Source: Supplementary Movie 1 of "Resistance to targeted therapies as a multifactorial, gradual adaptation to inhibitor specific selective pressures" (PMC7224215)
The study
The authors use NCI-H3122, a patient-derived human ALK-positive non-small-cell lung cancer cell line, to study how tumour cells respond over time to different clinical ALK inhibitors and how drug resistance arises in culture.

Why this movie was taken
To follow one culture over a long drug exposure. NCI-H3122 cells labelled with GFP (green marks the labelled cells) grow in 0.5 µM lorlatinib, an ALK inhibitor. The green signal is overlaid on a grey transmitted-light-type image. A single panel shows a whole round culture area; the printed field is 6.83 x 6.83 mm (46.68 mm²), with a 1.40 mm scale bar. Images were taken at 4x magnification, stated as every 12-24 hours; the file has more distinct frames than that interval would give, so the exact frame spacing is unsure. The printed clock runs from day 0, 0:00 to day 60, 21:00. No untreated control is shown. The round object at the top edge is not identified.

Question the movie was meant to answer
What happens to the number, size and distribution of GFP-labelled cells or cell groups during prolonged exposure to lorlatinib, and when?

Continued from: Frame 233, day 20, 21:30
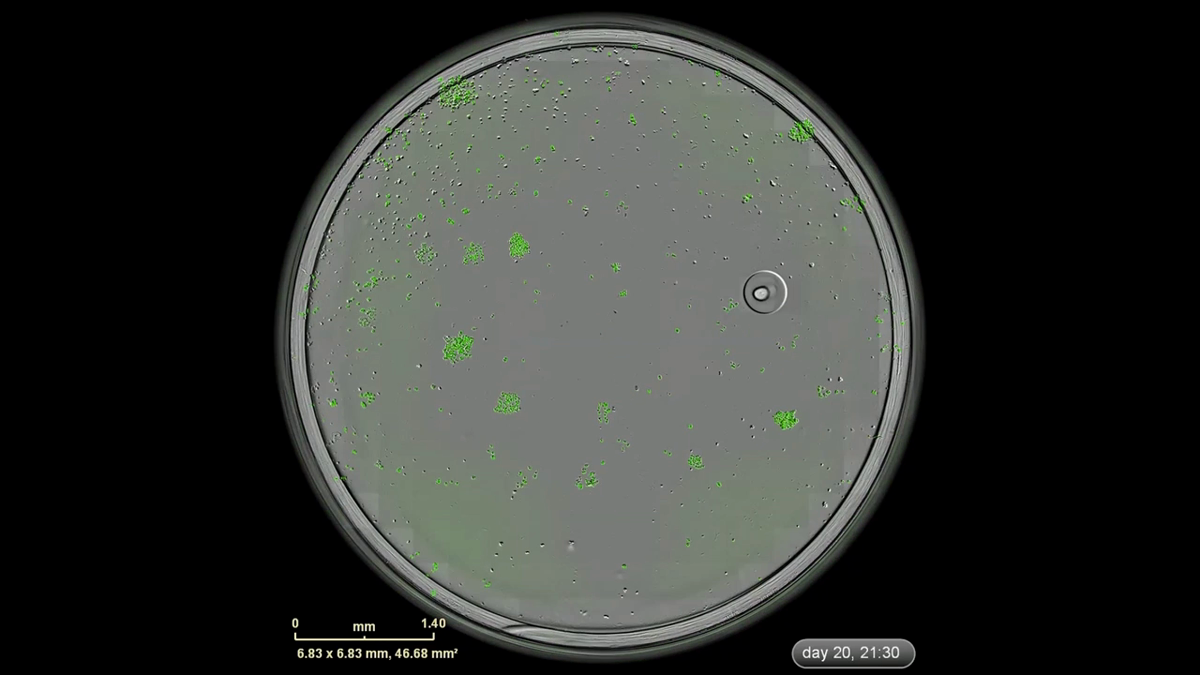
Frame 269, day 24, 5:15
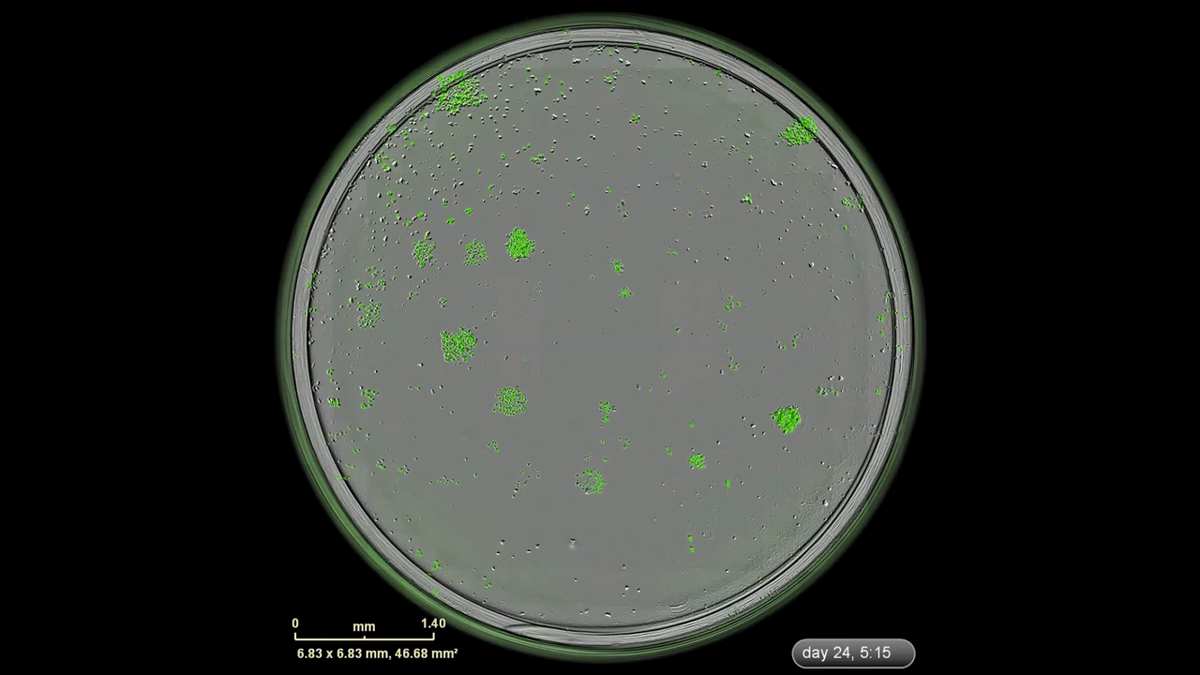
The established colonies keep expanding in lorlatinib after the presumed medium exchange, while most scattered cells remain static. Over 3.3 days the fast colony gains about 80% in area; the lower-right colony, the one below the main colony and the two at the upper edge each gain roughly 35-80%, and the main colony about 40%. They widen gradually around fixed centres, without a sudden jump or visible recruitment, so continued division best explains the growth, with spreading contributing where the upper-left and main colonies loosen. Area doubling now takes about four to seven days, no faster than before; a pause after fresh drug, crowding or cell death could each slow it.

The lower-middle group reorganises into an open, ring-like rosette and covers about 60% more substrate, so contacts are being remodelled and some division is likely. The dim rosette left of the fast colony doubles, and two small groups near the centre enlarge severalfold from a few cells. Bodies relocated to the upper edge have founded no obvious large colonies, suggesting that most are arrested or dead. Growth therefore comes mostly from groups already in place; a resistance mutation is still unproven.

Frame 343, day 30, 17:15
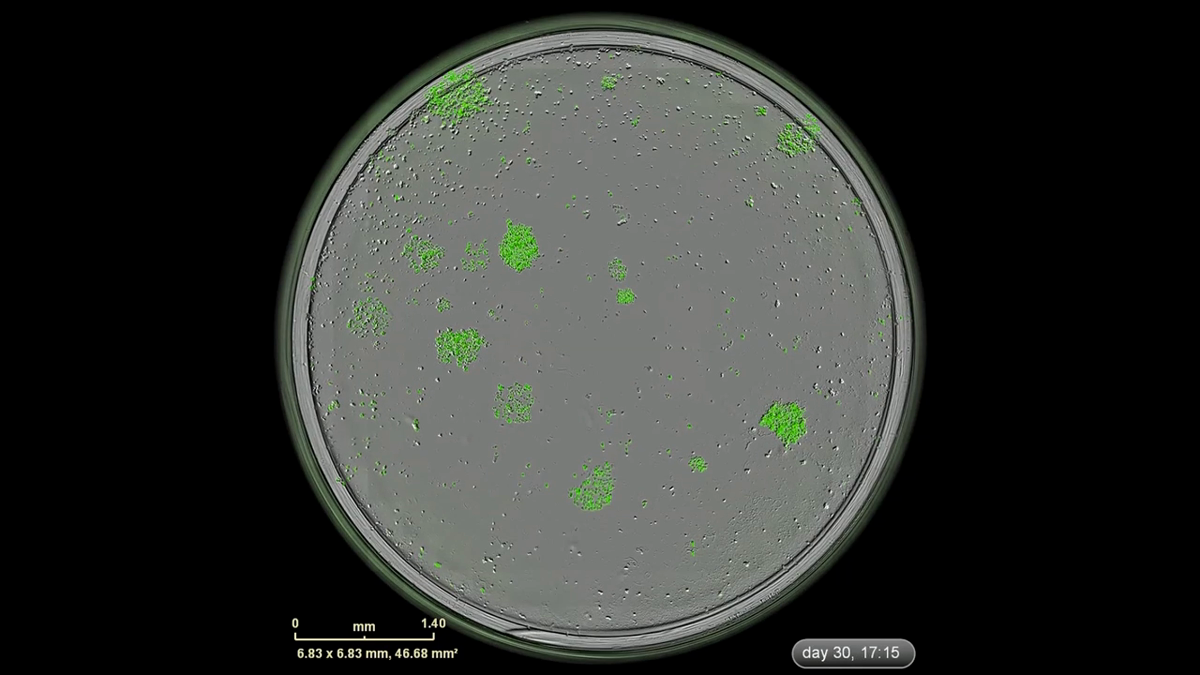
The lorlatinib-tolerant population keeps growing, but its colonies now diverge. The fast and lower-right colonies a little more than double in area in 6.5 days while staying dense, best explained by continued local division. The lower-middle rosette fills in and more than triples, so its open form was not failure; it was probably dividing as it remodelled. The outer rosette left of the fast colony and the loose patch at the left edge nearly double. The main colony gains about 40% with looser packing, and the upper-left one also widens less.

Between day 27, 21:15 and day 28, 1:15, rim fluorescence drops, small labelled clumps vanish or scatter, and unlabelled bodies soon multiply across the well: probably another medium exchange, about a week after the last. The fast colonies hold. The colony below the main one keeps its outline but loses about a fifth of its labelled area over the following days, and the upper-right one loosens, with some of its cells on the side wall. Expanding colonies are thus not all as firmly anchored as I suggested at day 20. Weak adhesion, cell death or scattering could each thin them; the frames cannot separate these. Tolerance therefore looks graded, with differing growth and cohesion under the same drug.

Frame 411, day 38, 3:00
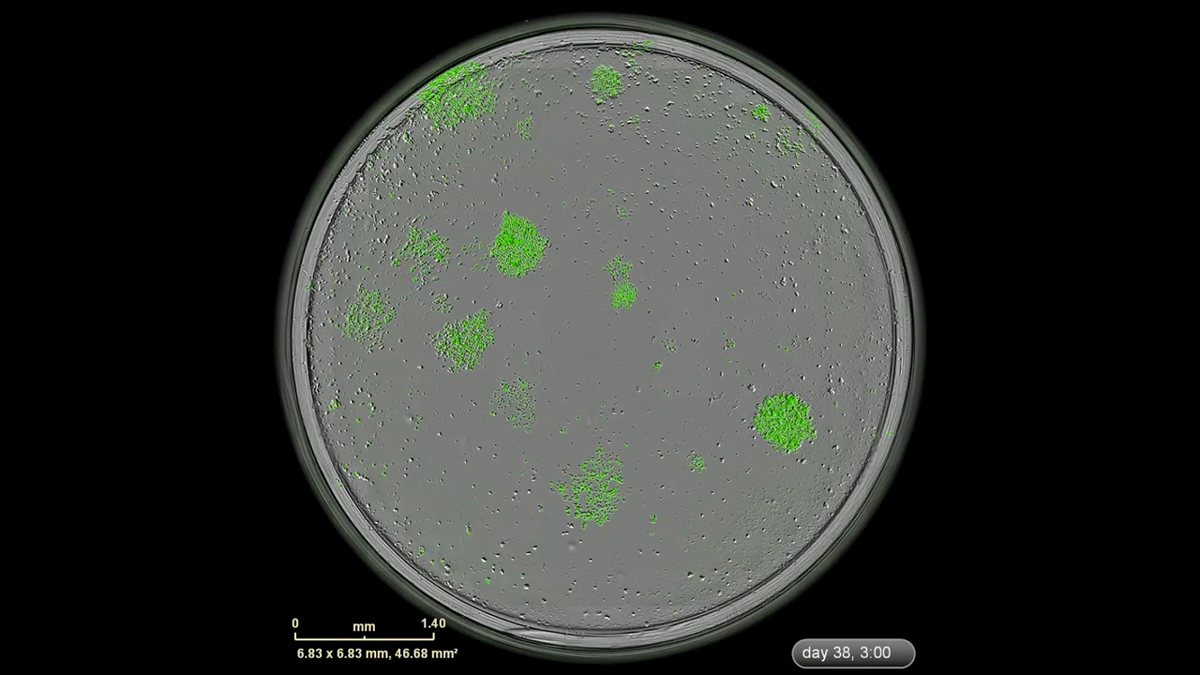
The lorlatinib-tolerant population keeps expanding, but some colonies now fail. The fast and lower-right colonies stay dense and gain roughly 80-90% in area over 7.4 days. Their doubling time has lengthened to about eight days, yet the fast colony's radius has advanced by roughly 10 µm a day since day 20. That fits division mainly in a crowded colony's outer zone, so slower doubling need not mean stronger drug action. A small clump near the top edge enlarges more than fourfold, and the compact group near the centre also widens, showing that late-growing groups can be tolerant too. The lower-middle colony widens but loosens, so area there overstates cell gain.

Between day 34, 15:00 and day 35, 15:00, rim fluorescence falls, probably through another weekly medium exchange, and three looser colonies lose about half their labelled area together: the upper-right one, the one below the main colony and the small cluster beside the fast colony. All three go on declining over the next days, while the dense colonies keep theirs. The colony below the main one was already sparse, so washing probably removed or exposed cells that were already failing, and death or dispersal then outpaced division. Early outgrowth therefore did not guarantee lasting tolerance.

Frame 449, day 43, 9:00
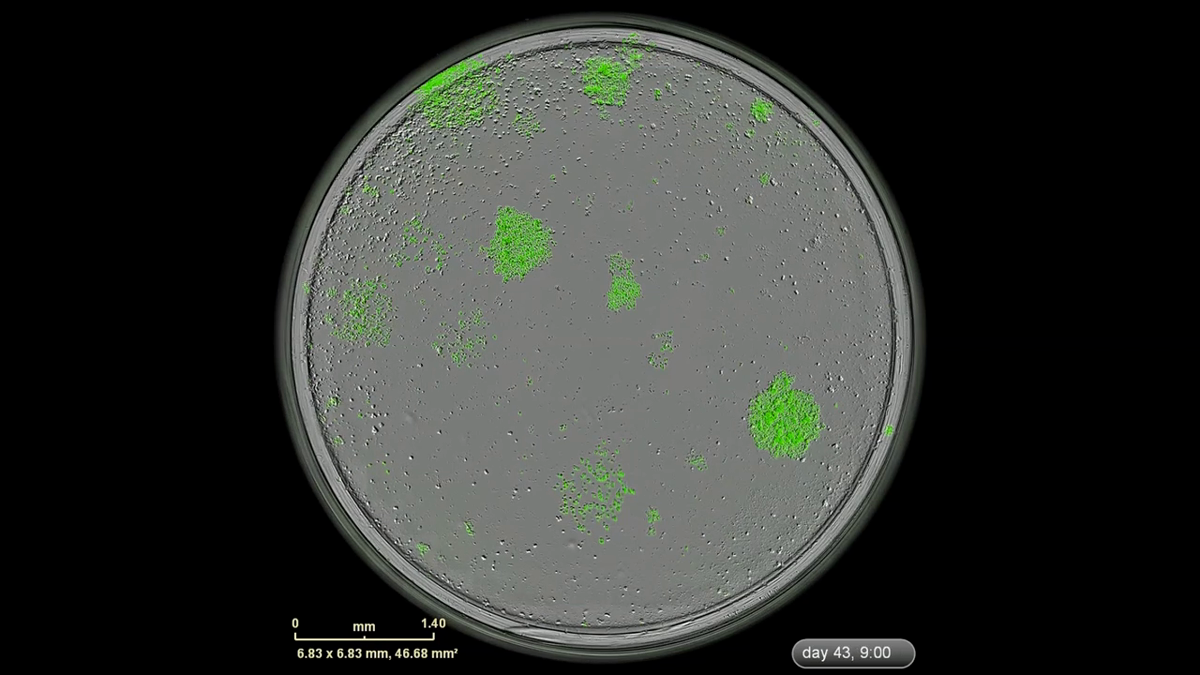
The lorlatinib-tolerant population is now being replaced from within: the main colony, the first to expand, collapses while others take over. It loosens slightly but stays well labelled until day 41, 21:00, then loses most of its cells by day 42, 3:00, leaving scattered survivors over its old footprint. The colony below it takes a different route: most of its bodies lose GFP over three days while staying in place, then clear in the same six hours, as expected if they died before detaching. The lower-middle colony and the cluster left of the fast colony thin further, so another medium exchange probably stripped weakly held cells. In the main colony GFP persisted up to the step, so weakened adhesion of living or newly dying cells explains its loss as well as earlier death does.

The dense colonies hold. The lower-right colony gains about 60% in area, helped by a labelled knob that pushes out from its upper edge within a day of day 38, 15:00, probably crowded cells spreading outward together. The fast colony gains about 30%, the top-edge colony about triples and the group near the centre fills in. Because neighbours in shared medium differ so sharply, heritable differences in survival or adhesion are plausible, but local flow could contribute, and resistance mutations remain untested.

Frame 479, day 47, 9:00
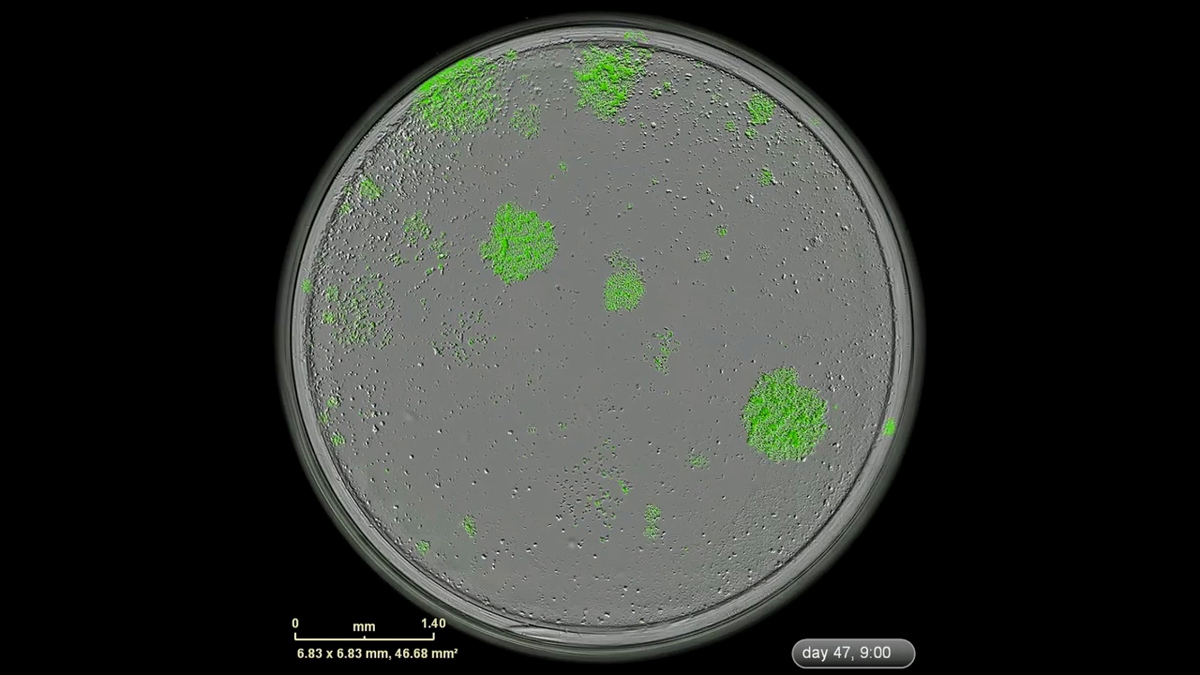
The lower-middle colony is now failing in place. Its cells lose GFP gradually, mostly after day 45, 9:00, yet many of their bodies keep their positions. With no abrupt washing step, and a small group beside it growing and staying labelled, detachment or a field-wide drop in background cannot explain this. Death with GFP leaking through damaged membranes is the likeliest cause, though falling expression below the display threshold is possible. The left-edge patch and the main colony's remnants fade similarly. This repeats what the colony below the main one did before day 42, so fading before detachment is now the commoner route; the main colony, still bright when most of it left, remains the exception.

Other groups keep dividing in lorlatinib. The fast and lower-right colonies gain roughly a quarter to a third in area, the fast one's radius still advancing about 10 µm a day; the top-edge colony gains nearly half. A compact labelled clump on the well's side wall, level with the lower-right colony, more than doubles, so growth is not confined to the flat floor. Small clusters also enlarge near the upper-right and upper-left rims. The latter gathers or divides where displaced bodies had settled, so some of those were probably viable, revising my day 24 view that most were arrested or dead.

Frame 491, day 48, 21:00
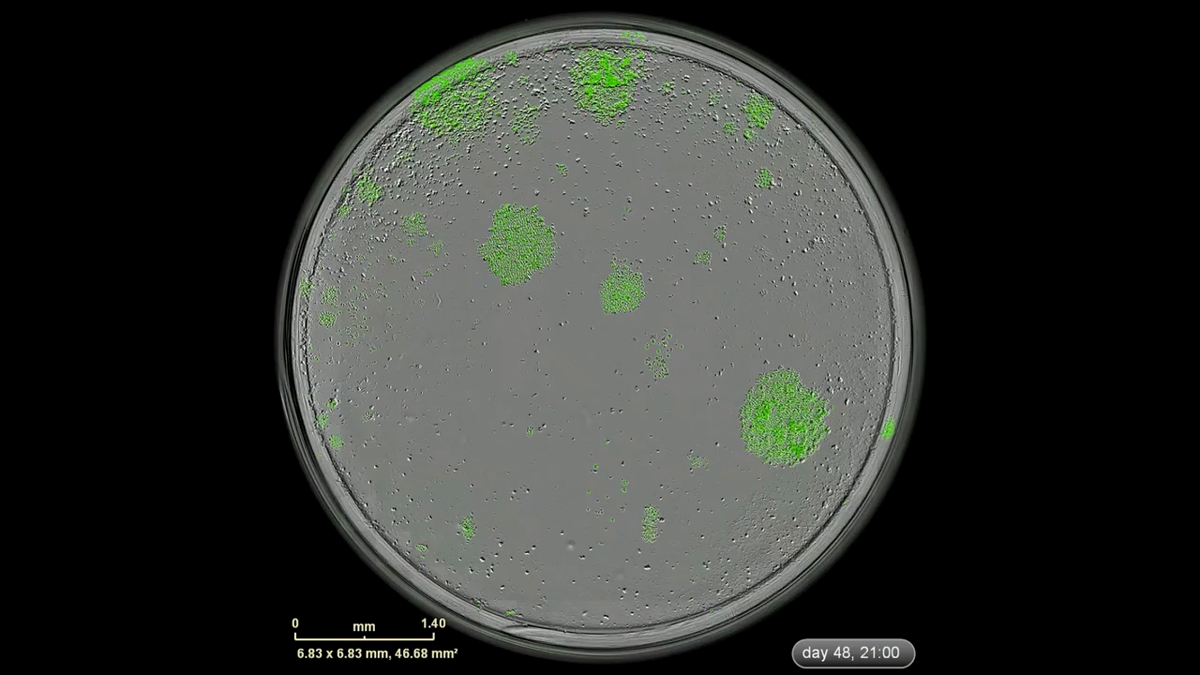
The failing colonies are now cleared from the substrate, while the dense lorlatinib-tolerant ones stay anchored. Little changes until day 48, 15:00. Within the next six hours, the last bodies of the main colony vanish, the lower-middle colony drops to a few labelled cells, and the left-edge patch loses most members. A loss this abrupt, about a week after the day 42 step, points to another medium exchange, not a burst of killing.

The cells that go are largely those that had already lost GFP, while small labelled clumps within the left-edge patch and the labelled group beside the lower-middle colony remain. This supports death and failed adhesion before the wash, although weakly attached living cells could be lost too.

The fast and lower-right colonies keep their outlines, but their cells look more separate and the fast colony's GFP is weaker. Contraction, as probably happened reversibly at day 14, or fresh-medium optics could explain this; it is not evidence of killing, and clear growth is not resolved in 1.5 days.

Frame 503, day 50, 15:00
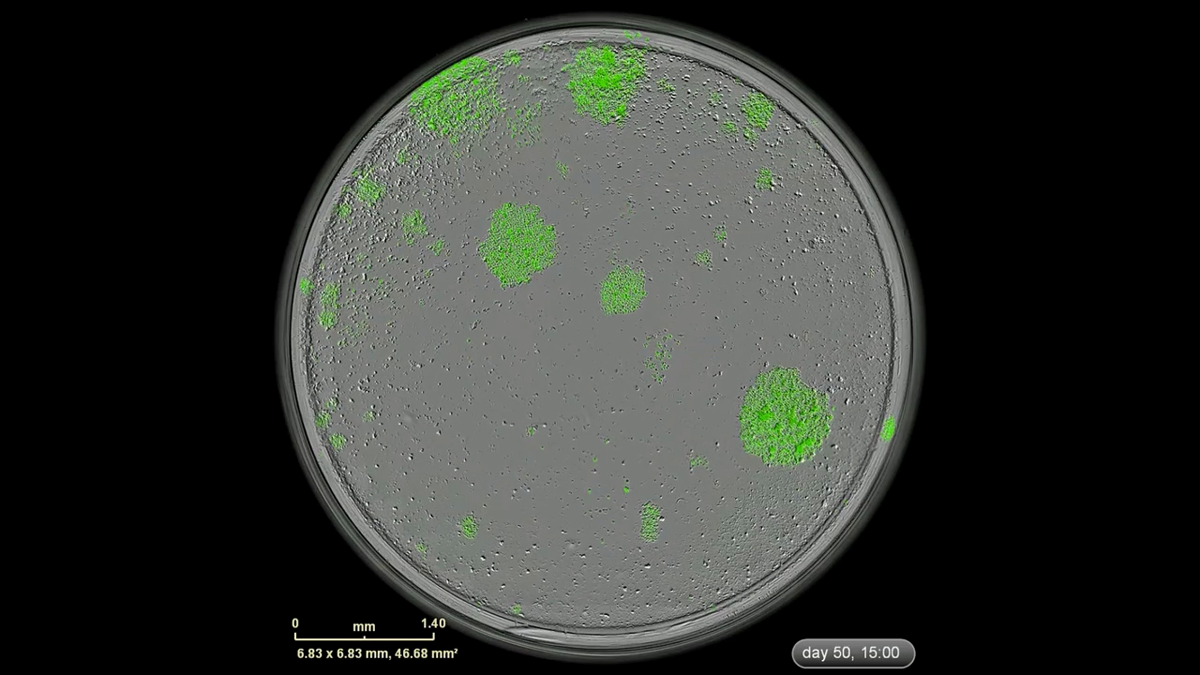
The anchored lorlatinib-tolerant colonies recover from the day 48 disturbance. The fast and lower-right colonies keep their positions, their cells look more tightly joined, and GFP in the fast colony strengthens again, so the earlier separation was probably brief contraction or changed optics rather than the start of killing. Their radii grow by about 10-25 µm, the lower-right one more. At about 10 µm a day, division would add just under 20 µm here, so the gain is consistent with continued growth, though re-spreading after contraction would look the same.

Smaller groups differ. The labelled clumps that survived in the left-edge patch fill in and nearly join, the top-edge colony regains or adds roughly a fifth to a third of its labelled area, and the upper-left one broadens a little, through division, re-spreading or both. The loose group beside the upper-left colony keeps fading, and the colony near the centre loses its loose upper fringe but keeps its compact core, so cohesion still tracks persistence.

By day 49, 3:00, unlabelled bodies reappear across the left half, too fast for division. They are probably debris or detached cells resettling.

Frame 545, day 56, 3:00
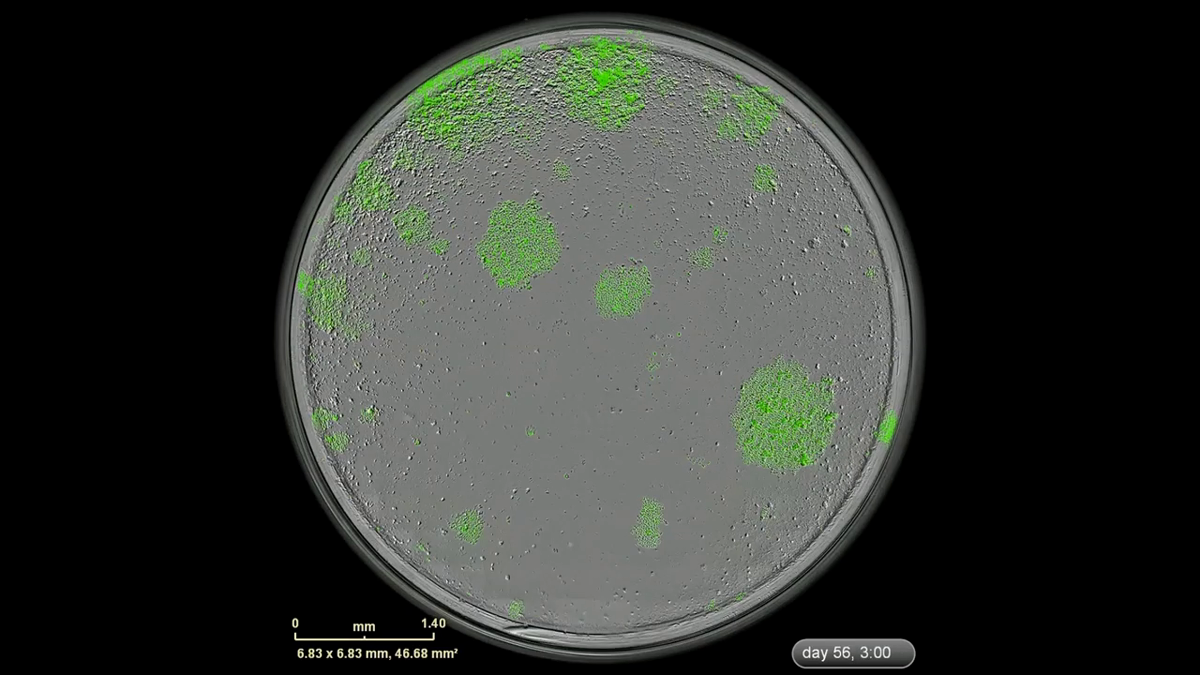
Lorlatinib-tolerant growth is now spreading to younger groups, while the oldest surviving colony slows. Small colonies at the upper-left, left and upper-right rims, and one near the lower-left rim, roughly double or more in area over 5.5 days. They enlarge gradually, so division is likely, though resettled cells and spreading may add to the crowded upper rim. The left-edge clumps merge, suggesting that the day 48 survivors were proliferative. The top-edge colony gains more than a third, and the clump on the side wall beside the lower-right colony spreads down toward the floor.

The lower-right colony gains about a fifth to a quarter, its radius still advancing roughly 8-10 µm a day. The fast colony gains only 10-15%, about half its former radial rate or less, perhaps because of crowding, stronger drug restraint or cell loss at its edge. The centre colony gains about a fifth but loosens.

Between day 55, 15:00 and day 56, 3:00, GFP weakens across the dense colonies, their cells look more separate, and loose bodies clear from the lower half, along with most of the sparse group below the centre colony. A week after day 48, another medium exchange is likely; it is not evidence of sudden killing.

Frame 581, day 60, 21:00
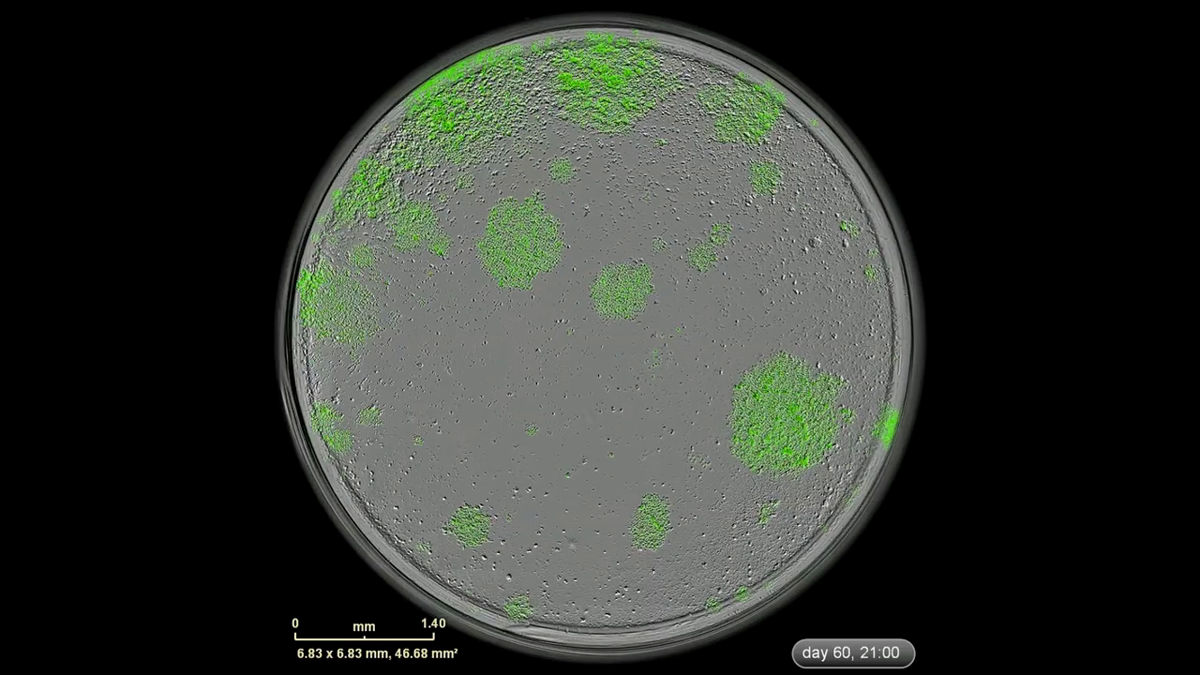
Lorlatinib-tolerant growth ends the movie spread across many younger colonies, while the fast colony has nearly stalled. Small colonies in the lower half, near the bottom rim and at the upper right gain roughly half to double in area in place, best explained by division; late starters also enlarge in the lower right, and the side-wall colony beside them now reaches the floor. The lower-right colony adds about 20%, still close to 10 µm of radius a day, but the fast colony gains only about 5-10%. Because similarly dense neighbours differ, crowding alone is a weak explanation. GFP and cohesion recover in the lower-right colony within a day, supporting brief disturbance at day 56.

After day 60, 9:00, loose bodies abruptly clear between the left-edge patch and its upper neighbours, leaving curved streaks. Local fluid flow probably removed them; the patch stays anchored, but its GFP dims, so injury is possible.

Over 61 days, an early stall gave way to uneven outgrowth with turnover among colonies; whether tolerance became heritable resistance remains untested.

